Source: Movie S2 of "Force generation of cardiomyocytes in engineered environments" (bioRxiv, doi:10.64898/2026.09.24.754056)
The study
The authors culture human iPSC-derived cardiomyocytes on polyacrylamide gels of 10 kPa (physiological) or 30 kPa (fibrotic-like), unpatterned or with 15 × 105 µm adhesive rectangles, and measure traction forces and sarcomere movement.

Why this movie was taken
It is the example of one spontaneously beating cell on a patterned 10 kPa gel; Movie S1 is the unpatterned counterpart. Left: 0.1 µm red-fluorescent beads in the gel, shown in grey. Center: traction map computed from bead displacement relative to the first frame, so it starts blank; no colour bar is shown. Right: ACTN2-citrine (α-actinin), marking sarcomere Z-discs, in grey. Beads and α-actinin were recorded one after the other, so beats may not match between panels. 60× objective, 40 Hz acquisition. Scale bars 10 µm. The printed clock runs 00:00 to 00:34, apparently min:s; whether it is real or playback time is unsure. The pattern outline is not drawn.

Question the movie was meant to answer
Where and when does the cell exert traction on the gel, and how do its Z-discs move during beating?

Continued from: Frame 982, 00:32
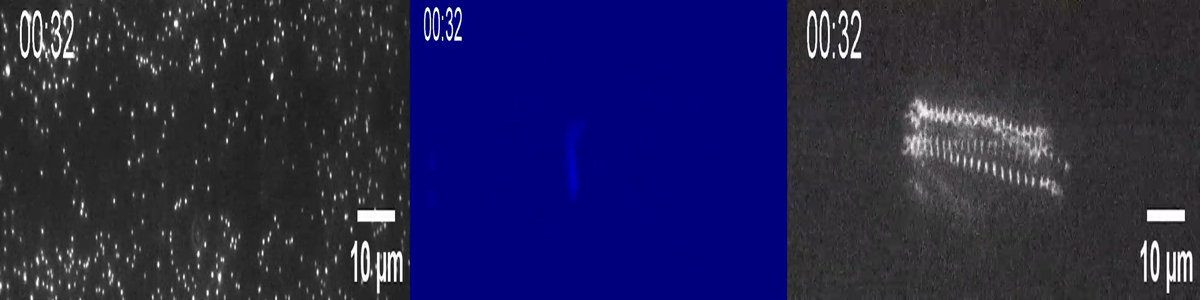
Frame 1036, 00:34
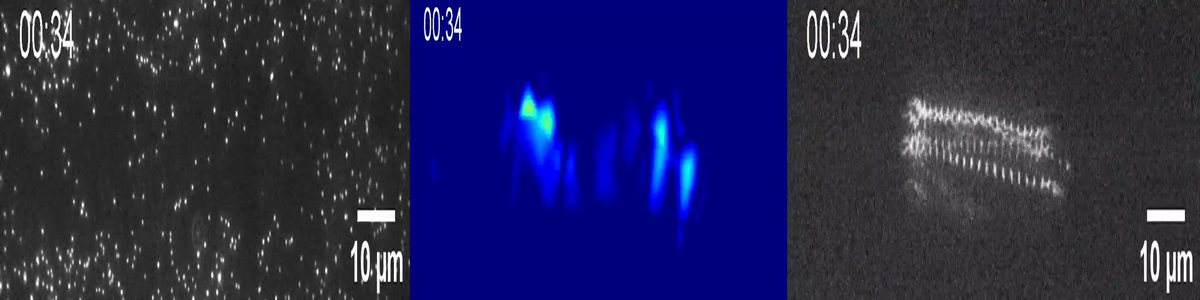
The cardiomyocyte rests for about a second and a half of clock time, then starts its last recorded twitch, going from near-rest to clear traction within about a third of a second. Faint paired traction returns at both ends and holds; the split end's outer site joins late. The trace then disappears as the pull begins, which is consistent with the gel passing back through its reference position but still close to noise.

As cross-bridges probably engage, both sites at each end carry similar intermediate loads, the opposite end's tip slightly ahead, and weaker patches appear farther inward, one of them where the last trace sat at 00:32.

After a further moment of shortening, the α-actinin-marked myofibrils re-lengthen by about 6–7%, beginning with three neighbouring sarcomeres that overshoot, two of them by more than 0.5 µm. They stay extended while spacing evens out, then shorten again by about 4–5% by 00:34 with Z-discs in register. This sarcomere cycle happens to coincide with the rising traction, but separate recording means it may be a different beat.

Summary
The cardiomyocyte beats spontaneously as discrete twitches: 14 complete pulls on the gel, with a fifteenth rising at 00:34. Calcium, not imaged here, presumably activates cross-bridges; sarcomeres in series shorten, and roughly parallel myofibrils 40–45 µm long draw both ends inward. Beads near the ends move up to about 1.2–1.4 µm toward the cell centre, simultaneously and oppositely. Traction rises in roughly half a second of clock time and collapses about as fast. Rests are nearly traction-free (00:11, 00:20, 00:27), so the gel recoils almost elastically and tension does not accumulate.

The rhythm is irregular, with peaks 1.5 to nearly 4 seconds of clock time apart, and longer intervals precede stronger pulls. In the separate α-actinin recording, 17 contractions each shorten the myofibrils by about 5–8%, and relaxation typically begins with one or a few sarcomeres springing past resting length.

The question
Largely answered in relative terms. Traction concentrates near both myofibril ends, is weaker between them, points inward, and appears only during twitches (peaks near 00:23 and 00:29, near-rest at 00:11, rise at 00:34). Z-discs at the two ends converge by about 2.1–2.9 µm and separate again. The clearest myofibril resolves individual sarcomeres: at peak contraction some shorten by up to 0.6 µm while others hardly change. Separate recording prevents linking Z-disc motion to force within a beat. Without a colour bar or relaxed reference, absolute force and constant resting tension remain unknown. The clock runs at about 30 frames per second; if every 40 Hz frame is shown, true times are a quarter shorter.

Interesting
1. Relaxation is uneven. Individual sarcomeres overshoot by about 0.35–0.9 µm, and the most stretched one varies between beats (clear near 00:09, 00:23, 00:26 and 00:29). This matches popping reported in similar cells (PMC13574337) and the sarcomere give that starts fast relaxation in isolated myofibrils (PMC7932984). Confidence is high in the pattern; whether it shapes gel unloading needs simultaneous bead and α-actinin imaging.

2. Longer pauses give stronger beats. The strongest pull (00:23) follows the longest pause, closely spaced pulls (00:13, 00:15) are weakest, and an early α-actinin beat at 00:23 is about 20% smaller. Slow recovery of calcium release (PMC3563653) could explain it. Confidence is moderate, from one cell; pacing at set intervals with calcium imaging would test it.

3. The split end's inner site flares on both the rise and the release of all 14 complete pulls, while nearby beads keep moving inward as the first flare collapses, so the flares are probably largely reconstruction errors. A milder real sequence remains: at both ends, beads toward the tips tend to move in and recover before those nearer the centre. Denser beads, vector maps and simulated tractions would separate the two.

4. Faint traction during rests coincides with beads settling slightly outward of frame 1, by roughly 7% of a beat's displacement. The reference frame probably caught slight tension. Confidence is low to moderate; blebbistatin followed by cell detachment would supply a true zero.

